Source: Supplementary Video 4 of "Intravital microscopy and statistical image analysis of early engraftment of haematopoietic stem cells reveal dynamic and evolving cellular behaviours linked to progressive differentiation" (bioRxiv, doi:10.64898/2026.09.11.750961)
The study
The authors inject purified haematopoietic stem cells (HSCs) and/or multipotent progenitors (MPPs) into lethally irradiated mice, then film and track the cells and their progeny in the skull (calvarium) bone marrow of living, anaesthetised recipients.

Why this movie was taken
It is an example of the MPP group, filmed 2 days after injection in a nestin-GFP recipient. Green is either GFP+ transplanted MPP-derived cells or the host's nestin-GFP stromal cells; both have the same colour and the frames do not label which is which. Grey is bone collagen (second harmonic generation); blue is Cy5-dextran injected into the blood. Single panel. Stacks of 12-14 planes, 3-5 µm apart, were taken every 3 min and shown as maximum projections; some signal was segmented by thresholding for display. The printed clock runs from 0 to 516 min. No scale bar; the full imaged field is about 283 µm wide, but whether this view is cropped is not stated.

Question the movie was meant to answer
How do the transplanted cells behave in the marrow over the imaging session?

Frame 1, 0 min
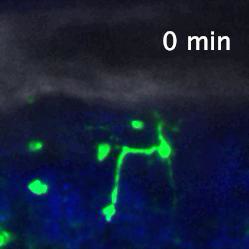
Two days after lethal irradiation and transplant, the skull marrow is nearly emptied of its own blood-forming cells, and multipotent progenitors (MPPs) must settle in it and rebuild blood production. MPPs normally divide often and supply mature lineages, with less lasting self-renewal than HSCs. They depend on vessels and perivascular stromal cells, which in other studies include nestin-GFP cells that supply retention and survival factors such as CXCL12 and stem cell factor. The session asks whether MPP-derived cells stay put, wander, divide or disappear in this damaged niche.

Here the marrow lies beneath a collagen-rich bone edge. A GFP+ cell with long, thin, angled processes is probably host nestin-GFP stroma, its arms perhaps following small vessels. The separate compact GFP+ bodies, rounded to slightly lobed, are probably MPP-derived cells; they sit scattered, a short distance from the bone. The body at the far end of the long process could be a second stromal cell or a donor cell resting on it, and only movement may tell. Dextran is diffuse and stronger deeper in the marrow, without crisp vessel walls, consistent with the leaky sinusoids known after irradiation, though projection also blurs them. One frame cannot show motility; the lobed cell could be crawling, dividing or two touching cells.

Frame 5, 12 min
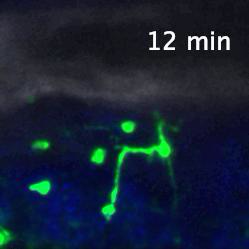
The compact GFP+ cells are crawling through the marrow while the stroma stays anchored. The branched cell and its long processes hold their place, so tissue drift cannot explain the movement, and the difference supports reading the compact cells as MPP-derived. The cell nearest the bone barely moves at first, then shifts by less than a body length and looks rounder and larger, partly perhaps because more of it enters the imaged depth. The cell beside the stromal bend creeps away from it, while the two cells farther along move the opposite way, so no shared flow or single gradient is evident.

The lobed cell stretches, then becomes pear-shaped, with a broad leading end and a narrow tail that has hardly advanced. It now looks like one polarised cell rather than a dividing pair. This suggests amoeboid migration, probably with actin pushing the front and myosin squeezing a still-attached rear. The body at the end of the stromal process stays put, favouring stroma, although a tethered donor cell remains possible.

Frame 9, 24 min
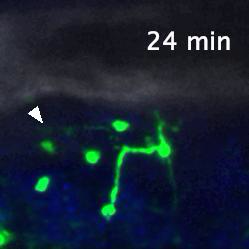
The compact cells keep crawling, each cycling between stretched and rounded shapes, as expected of amoeboid cells that extend a front and then pull in the rear. The pear-shaped cell mainly completes the second half of that cycle: its tail shortens steadily into a compact oval while its front gains little ground, suggesting that rear adhesions have let go and cortical myosin has contracted.

The cell beside the stromal bend briefly becomes two-lobed, then draws the lobe facing the stroma into a single round body. This looks like protrusion and retraction, not division, and the cell ends a little under half a body length farther from the stroma. The cell nearest the bone elongates and moves the same way, roughly parallel to the bone, perhaps along a faint process beside it.

The dim cell still creeps the opposite way and dims only slightly. Two fainter bodies come into view, one near the thin process and one, from about 18-24 min, against the stromal arm close to its cell body. They are probably donor cells rising from another depth or leaving a vessel. The authors' arrowhead points into nearly empty marrow, its target not yet clear. The stroma and its terminal body remain fixed, further favouring a stromal identity for that body.

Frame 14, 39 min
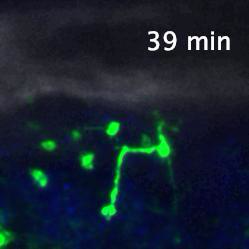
The MPP-derived cells keep probing and turning rather than travelling steadily. The pear-shaped cell, whose rear had just retracted, pauses as a compact wedge, then extends a new lobe at roughly a right angle to its old axis and shifts that way, so its actin-rich front has probably re-formed on another side. Its two bright lobes remain joined; early division is possible, but elongation during the turn explains them more simply.

The cell nearest the bone sends out several short, blunt protrusions before rounding up about half a body length farther from the stroma. The cell beside the stromal bend drifts slowly the same way, mostly round, and ends with an irregular edge.

The dim cell stays almost in place at steady brightness. The faint cell near the thin process brightens, and the faint body resting against the stromal arm, next to the stromal cell body, becomes distinct. More donor cells are therefore probably coming into view, by climbing from another depth or by leaving a vessel; the frames cannot tell which. The arrowhead seems to follow a barely visible body moving away from the stroma, which itself stays anchored.

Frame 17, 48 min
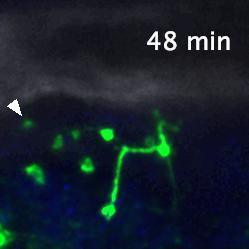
The MPP-derived cells keep repolarising and crawling over short distances without yet dividing. The formerly pear-shaped cell's two bright lobes merge into one long, curved body, so the turn was elongation rather than early division. Its end farthest from the stroma becomes broader and brighter while the other tapers and hardly moves, as expected of a front advancing before the rear detaches.

The cell nearest the bone briefly becomes lobed, then compacts into a wedge about half a body length deeper into the marrow, now leaving the bone edge. The cell beside the stromal bend shifts a little less in the same direction while changing shape; its dimmer centre may be nucleus or a fold of the cell. The dim cell resumes creeping toward the faint cell near the thin process, turns its long axis and now does fade, probably shifting in depth.

The arrowhead's target is clearer: a small GFP+ body that brightens as it moves slowly away from the anchored stroma. It is probably a donor cell arriving in view, either migrating from deeper marrow or just out of a vessel. The faint body against the stromal arm stays put beside the stromal cell body.

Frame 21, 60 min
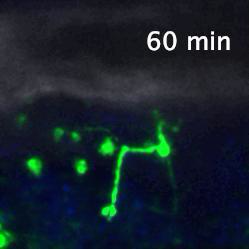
The MPP-derived cells keep crawling independently, and the cell nearest the bone makes the clearest advance so far, a little under one body length deeper into the marrow in 12 min. It elongates, then becomes a teardrop with a broad front pointing away from the bone and a tapered rear. It ends angular with short projections close to the stromal bend, where it may be probing the process, though overlap in projection is possible.

The long, curved cell draws in its tapered end and becomes compact, which supports the earlier front-then-rear reading. The cell beside the bend stretches, rounds up and shifts away from the stroma, again without dividing. The dim cell creeps toward the bone while its faint neighbour stays near the thin process. The arrowed cell also moves toward the bone but now dims, probably shifting in depth.

The stroma stays anchored. Its terminal body shows a clearer cleft between two lobes but does not move at all, unlike every donor-like cell here, so a knobbed end of the stromal process remains likelier than a donor cell resting on it.

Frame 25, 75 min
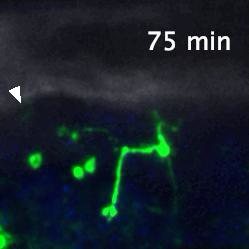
The MPP-derived cell that had paused near the stromal bend now leaves it and crawls about one and a half body lengths to lie against, or nearly against, the cell deeper in the marrow. It stays lobed and slow until 66 min, then moves roughly twice as fast. By 72 min it is a teardrop whose tail points back toward the bend, as expected if the rear was the last part to release. The stromal process does not bend, so any contact was weak or only overlap. The second cell rounds up and nearly stops, so the newcomer does most of the approaching. These neighbours are not division products; whether one attracts the other is unknown.

The formerly long, curved cell draws in its remaining point and becomes round with a dimmer centre, perhaps its nucleus, while shifting slightly toward the bone. The dim cell fades further, and the arrowed cell almost vanishes without visible fragments, so it is probably leaving the imaged depth, though death cannot be excluded. The stroma's cleft terminal body stays fixed, its identity unresolved.

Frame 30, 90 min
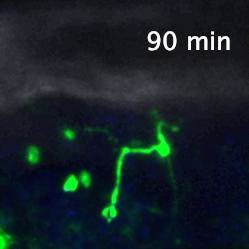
The two MPP-derived cells that had met now crawl deeper into the marrow as a pair, ending about one body length on, and then loosen. At 78 min they press together or overlap so closely that they look like one mass, with a short tail pointing back along the newcomer's path. By 87 min two bodies are visible again, so this is neither fusion nor division: two cells went in and two came out. One is now larger and brighter, the other dimmer and probably partly out of depth; either could be the newcomer, since identities are lost in the merged phase. Their joint shift suggests transient adhesion or a shared path.

The round cell alternates between round and oval and creeps slightly toward the bone. The dim cell and its faint neighbour resolve into one brightening body, through overlap, loss of one from the imaged depth, or two lobes of a single cell. The arrowhead disappears as its target leaves only a doubtful trace near the bone.

Against the anchored stromal arm, a faint flattened body now lies midway between cell body and bend. It is probably the faint cell seen earlier beside the stromal cell body, now sliding along the arm.

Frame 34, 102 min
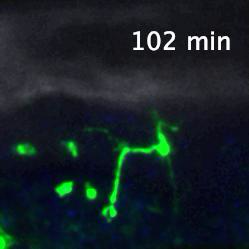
The two MPP-derived cells that had met now part, so their contact was brief and formed no lasting bond. The brighter one creeps steadily away from the stroma and deeper into the marrow, staying broad and angular. Its dimmer partner hardly moves at first, stretches into a narrow body, then accelerates after 96 min toward the end of the stromal process. By 102 min it has a bright, rounded front and a thin, faint tail, as expected when most of the cell body has moved into the new front. Its brightening fits the earlier idea that it was partly out of depth. It has not reached the stroma, so attraction to it is only a possibility.

The body near the thin process travels about one body length away from the bone as one unit, elongating with a faint side projection, so it is probably a single cell. The formerly round cell turns its long axis and shifts away from the stroma, its dim centre persisting. The stroma stays anchored, and no division is visible.

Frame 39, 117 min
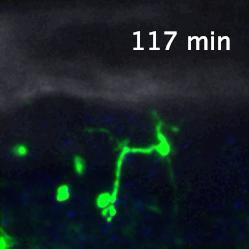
One MPP-derived cell now reaches the end of the stromal process, the closest approach to stroma so far. This is the former dimmer partner, and it does not travel steadily: until 108 min it mostly stays in place and pulls in its thin tail, then it stretches toward the process and advances about one body length. It touches or overlaps the process by 114-117 min, rounded and apparently larger. If the contact is real, stromal CXCL12, stem cell factor or VCAM-1 could favour adhesion, as known from other work, but chance encounter or overlap in depth remains possible. A lasting stop would support retention. The terminal body beneath it keeps its place and now looks more finely lobed.

The brighter former partner stops its steady retreat, extends a brief point and compacts. The cell that left the thin process continues deeper by about one body length, elongated along its path. The farthest cell loses its dim side and becomes small and round, by retraction or a shift in depth.

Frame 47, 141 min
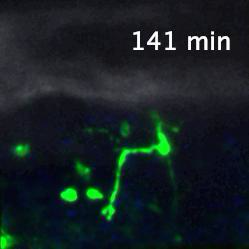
The MPP-derived cell that reached the stromal end does not stay, so this contact was a visit of roughly 20 min, not lasting retention. It slides a short way up alongside the process until 132 min, rounded, then stretches and leaves by 141 min with its tapered end pointing back at the process. That shape suggests the rear let go last, so real but weak adhesion is plausible, although the process barely bends. The lobed terminal body stays behind unchanged, which again favours stroma.

The departing cell heads back toward its former partner, which has reversed and crept toward the stroma, so the gap between them narrows. Mutual attraction is possible, but so is chance turning.

A faint body separates from the stromal bend and moves about one body length toward the bone, its dim centre perhaps a nucleus. It is probably the same faint donor cell that lay against the stromal arm from about 24 min and slid along it to the bend by about 100-117 min. If so, it followed the stromal surface for well over an hour before letting go. The cell from the thin process turns, becomes irregular and dims, and the farthest cell also dims, probably by shifting in depth. No division is visible.

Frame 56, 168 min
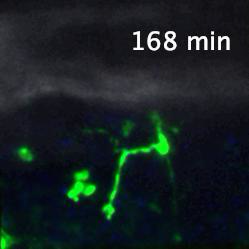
Three MPP-derived cells now gather into a tight cluster beside the stromal process, without settling on it. The cell that left the stroma rounds up, turns its long axis toward the bone and meets the dim cell from the thin process by about 150-153 min, while its former partner closes in more slowly. Each shifts only about half a body length or less. The dim cell brightens as it joins, supporting the earlier reading of a depth shift. Because all three arrived separately, this is aggregation rather than clonal growth; mutual adhesion, a shared cue or a confined marrow space could each cause it.

The former partner stays broad until 159 min, then reshapes quickly into a forked, lobed body and ends elongated with a short side projection. Competing protrusions at contact are the simplest explanation; a hidden cell or early division remains possible, but no separate daughters appear.

The farthest cell becomes oval and edges deeper, its bright part toward the bone, while the stroma stays anchored.

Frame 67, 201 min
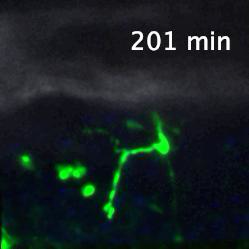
The three-cell cluster loosens, leaving one MPP-derived cell alone while the other two stay in close contact. The cell nearest the stromal process hardly moves. It rounds up as the others withdraw by 180 min, so the gap comes from their retreat. Its rounding could be a migratory pause or preparation for mitosis, but it has not divided.

The other two stack and press into one mass, shifting about one body length toward the bone and away from the stroma. The mass stays compact until 189 min, turns its long axis roughly parallel to the bone by 195 min, then resolves into two bodies with dimmer edges by 201 min. Two separate entrants make rearrangement the simplest explanation, and the mass never exceeds their combined size. Their longer contact suggests mutual adhesion, but shared confinement remains possible.

The farthest cell edges slightly deeper, ending with a compact bright part and a dim extension. The faint cell that left the bend continues about one body length toward the bone until roughly 192 min, then reverses and stretches toward the stromal cell body. The stroma itself stays anchored.

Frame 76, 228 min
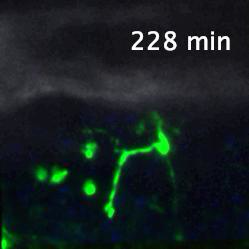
The MPP-derived cells swap partners, so their close contacts again prove temporary. The stacked pair separates by 207 min. The member nearer the stroma moves toward the bone in two steps, early and again after 219 min, for about one and a half body lengths in all. It ends unevenly lobed but still as one body, so protrusion explains this better than division. Its former partner barely moves, although its protrusions keep changing.

The farthest cell then approaches that partner. Its dim extension lengthens until about 213 min, and by 219 min the cell body has moved nearly two body lengths to the extension's tip, where it later rounds up just short of contact. The extension was therefore probably a leading protrusion, not a tail, through which the cell contents flowed forward, perhaps squeezing through a narrow gap.

The lone cell stays nearly in place and still has not divided, which makes preparation for mitosis less likely than a migratory pause. The faint cell edges back toward the anchored stroma, into the angle between the stromal arm and cell body.

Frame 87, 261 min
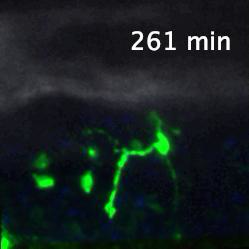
The MPP-derived cells rearrange again, and the faint donor cell comes back to the stromal arm between bend and cell body, which it had probably followed earlier. It moves a little over one body length, mostly by 240 min, then stays there for at least 20 min, mostly rounded. The arm bows very slightly away from it by the end, which hints at physical contact, though depth overlap remains possible.

Among the two neighbours farthest from the stroma, the brighter cell bends into two joined lobes by 240-243 min, then draws the stroma-facing lobe into its body as it moves about one body length away. That lobe was therefore probably a trailing rear, not a daughter cell. The dimmer cell shifts toward the bone as the brighter one slides past.

The cell nearest the bone shrinks by 234-237 min to a small bright spot with a dim halo. Partial exit from the imaged depth is likeliest, but death cannot be excluded. The lone cell turns from round to spindle-shaped with little net movement and has not divided.

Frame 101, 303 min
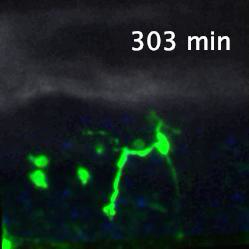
The faint donor cell stays against the stromal arm, flattening along it around 264-273 min and then rounding again, so this second visit has lasted about an hour. That is roughly three times as long as another cell's visit to the stromal end. With its probable earlier slide along the same arm, this makes repeated adhesive contact more plausible for this cell, although it could simply lie at another depth.

The other MPP-derived cells slow down, reshaping more than they travel. In the pair farthest from the stroma, the dim cell brightens by 276 min, probably as it re-enters the imaged depth, then stretches toward the stroma. The pair stays apart until 288 min, then both cells compact and touch or overlap by 297-303 min. They were already two cells, so this is renewed contact, not division.

The lone cell tilts, shortens and shifts about half a body length toward the bone, still undivided. The shrunken cell drifts slowly toward the stromal bend. Its dim outline briefly broadens around 273-282 min and no fragments appear, favouring a depth shift over death without excluding it.

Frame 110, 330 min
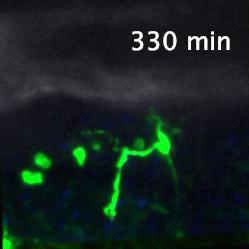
The lone MPP-derived cell ends its long pause and crawls toward the bone, showing that its stationary phase was neither permanent settling nor, so far, a prelude to division. It first stretches with little gain, then speeds up after 315 min and covers about one body length. By 330 min it is a teardrop with a broad front toward the bone and a tapered rear, so actomyosin is probably pulling in the tail behind an established front. Its path brings it close to the shrunken cell, which stays small and dim without breaking up, but attraction cannot be inferred.

In the neighbouring pair, the cell farther from the bone points a protrusion away from the stroma, then shifts about half a body length that way and compacts into a block. Its partner retracts a side projection, rounds, then elongates slightly, and their contact loosens.

The faint cell keeps its place in the stroma's upper arm, now for about 90 min, further supporting retention there, though depth remains uncertain.

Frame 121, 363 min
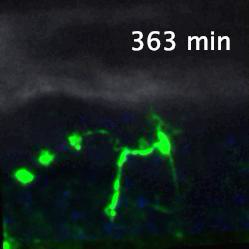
The MPP-derived cell that had left its long pause keeps crawling toward the bone, then stalls where it meets the faint, arched process. It stretches into a spindle by 342 min and reaches the process by about 351 min, nearly one body length on, with a broad front and a small knob at the rear, probably a uropod-like tail still being pulled in. It then stays near the process and turns lobed, so the process may be a foothold, though overlap is possible. The knob is too small to suggest a daughter cell.

The shrunken cell fades in place and is gone by 345 min. Depth exit and death both remain possible; no fragments appear, and uptake by the crawling cell is not supported.

The other pair separates: one cell moves about half a body length away from the stroma and rounds up, while its partner brightens, briefly points toward the stroma, then compacts. On the stromal arm, the faint cell flattens briefly around 342-348 min and again near the end, still in place after about two hours.

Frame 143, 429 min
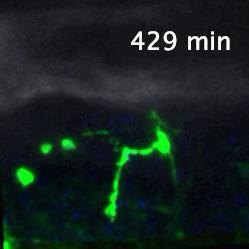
The MPP-derived cells give up their footholds again. The cell stalled at the arched process stays lobed until 384 min, then stretches and shifts about half a body length away by 408 min, leaving the process undisturbed. Its small knob merges into the elongated body by 396 min, supporting a retracting rear rather than a daughter cell.

Its neighbour crawls about one body length toward the bone, with a bright front and a dim trailing part that is drawn in by 396 min. The two touch or nearly touch at 402-405 min and part by 408 min; the neighbour then slips back slightly, and both shrink and dim, probably by compaction or a change in depth. The farthest cell mainly reshapes in place.

The faint cell on the stromal arm brightens, rounds up with a dim centre and lifts less than half a body length off the arm at 372-384 min. It then drops back, shrinks to a small spot against the arm by 390-396 min and is gone by about 400 min. Its second stay of more than two hours was therefore probably not permanent retention. Depth exit behind the arm is likeliest, but death remains possible. The arm's slight bow does not relax afterward, so the cell need not have caused it. No division is visible.

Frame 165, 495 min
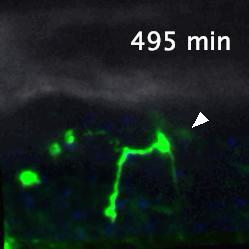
The MPP-derived cells are still meeting, parting and probing, with no clear division after more than eight hours. The two cells near the arched process touch by 438-441 min and form one compact body by 450 min, which tilts and lengthens until 474 min. It narrows into a dumbbell at 480-483 min, and two bodies draw apart by 489-495 min. Two cells entered and two emerged, each about the size of the smaller entrant, and the merged body was larger than either entrant alone, so contact with overlap is simplest. The dumbbell stage resembles cytokinesis, however, so loss of one cell from the imaged depth and division of the other cannot be excluded.

The farthest cell rounds up, then sends a tapered protrusion toward the stroma, about one body length long at 474-477 min. It pulls most of this back by 483 min and gains little ground, unlike its earlier advance into an extension, so the front probably failed to gain traction.

Beyond the stromal cell body a very faint body, perhaps traceable from about 456 min, brightens and moves toward it, arrowed from 480 min. It is probably another donor cell arriving from depth or from a vessel. The stroma stays anchored and its main arm keeps its brightness, but the branch toward the bone and the arched process fade, so some shallow structures may be leaving focus.

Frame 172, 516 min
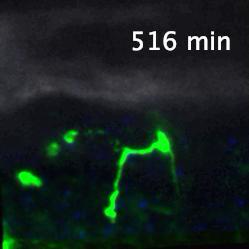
The MPP-derived cells end the session still reshaping and probing, with little net travel and no new division. The farthest cell stretches from a compact body into a slanted oval by about 507-510 min, its narrower end pointing toward the stroma and away from the bone. This renews the direction of its earlier failed protrusion, so a polarity axis may persist even without traction.

The two small bodies stay separate. The one beside the arched process brightens slightly and curves, extending a blunt point toward that process, while its partner dims and hardly moves. Their unequal behaviour gives no support for newborn sisters, but cannot rule them out.

The arrowed faint body reaches the side of the stromal cell body by about 501 min, at its brightest, slides a short way along it away from the bone, then fades to a trace by 516 min. It may have brushed the stroma before slipping out of depth, though overlap would look the same.

Over 8.6 hours, then, these cells alternated crawling with pauses and made only temporary visible contacts, while several came into view or vanished and the stroma stayed anchored. This suggests exploration rather than stable niche settlement at day 2, in this one field.

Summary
Two days after irradiation, donor MPP-derived cells must find supportive sites in marrow emptied of most blood-forming cells. Here the compact GFP+ cells, probably donor cells, crawled independently while the branched, probably nestin-GFP, stroma stayed anchored apart from modest reshaping. From 12 min they alternated stretched, pear-shaped and rounded forms. This suggests amoeboid movement, probably driven by actin at the front and myosin at the rear, though neither was imaged. Two cells met near 75 min, moved together and parted by 102 min. One reached the stromal end around 114-117 min and left by 141 min. Three gathered by 168 min, then separated in stages and swapped neighbours by 228 min. A faint cell lay against the stromal arm from about 24 min, probably slid along it to the bend by 100-117 min, left, returned by about 240 min and vanished by about 400 min. The authors' arrowheads mark two further faint cells that came into view and faded again (about 24-75 and 480-516 min). The lone cell paused until about 315 min, then crawled away. At 516 min three compact bodies remained, one dim, with no clear division, although an event around 450-495 min is ambiguous.

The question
The movie answers partly. Donor-like cells were motile but wandered locally, with pauses, turns and reversals, repeatedly appeared in and disappeared from view, and made temporary contacts with each other and perhaps with stroma. Comparing 0, 60 and 141 min shows cells changing position against fixed stroma; 117 and 141 min show arrival at the stroma and departure; 168-228 min shows clustering and dispersal. This fits exploration better than stable settlement, yet long pauses also occurred. In other work, transplanted mouse progenitors were more motile and elongated than HSCs (PMC4649139), which agrees with this behaviour. Shared GFP leaves identity uncertain, projection makes contacts unproven, newly seen cells may have left a vessel or changed depth, and lost cells may have changed depth, entered a vessel or died. One field cannot show eventual engraftment, blood production or how MPPs differ from HSCs.

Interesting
1. Donor-like cells repeatedly met, pressed together and parted (75-102, 150-228 and 438-495 min). They may adhere weakly, share a cue or be confined by marrow spaces. I am confident that close approaches recur, but not that contact is real or attractive. Multicolour donor cells, finer depth sampling and comparison with randomised tracks would test this.

2. Stromal visits differed: one cell stayed about 20 min at the process end, while a faint cell probably used the stromal arm twice, for over an hour while sliding along it and later for more than two hours. Donor state or local stromal signals might set the length of stay. My confidence is low: few visits were seen, the faint cell was hidden for part of its slide, and the arm's slight bow persisted after it vanished. Separate donor and stromal colours, with CXCR4 or VLA-4 blockade, would test it.

3. Diffuse dextran fell to about a fifth, with a time constant near 64 min, while the bone signal held steady and small spots persisted, one in nearly the same place at 60, 141, 303 and 516 min. Clearance of tracer from blood and tissue is probably the main cause, with dye bleaching possible; a fall of similar size in the authors' HSC movie shows it is not particular to this field. Macrophages or sinusoidal endothelium may hold the persistent spots. The change is clear, its cause is not. Macrophage and endothelial labels with repeat dextran injection would test uptake.

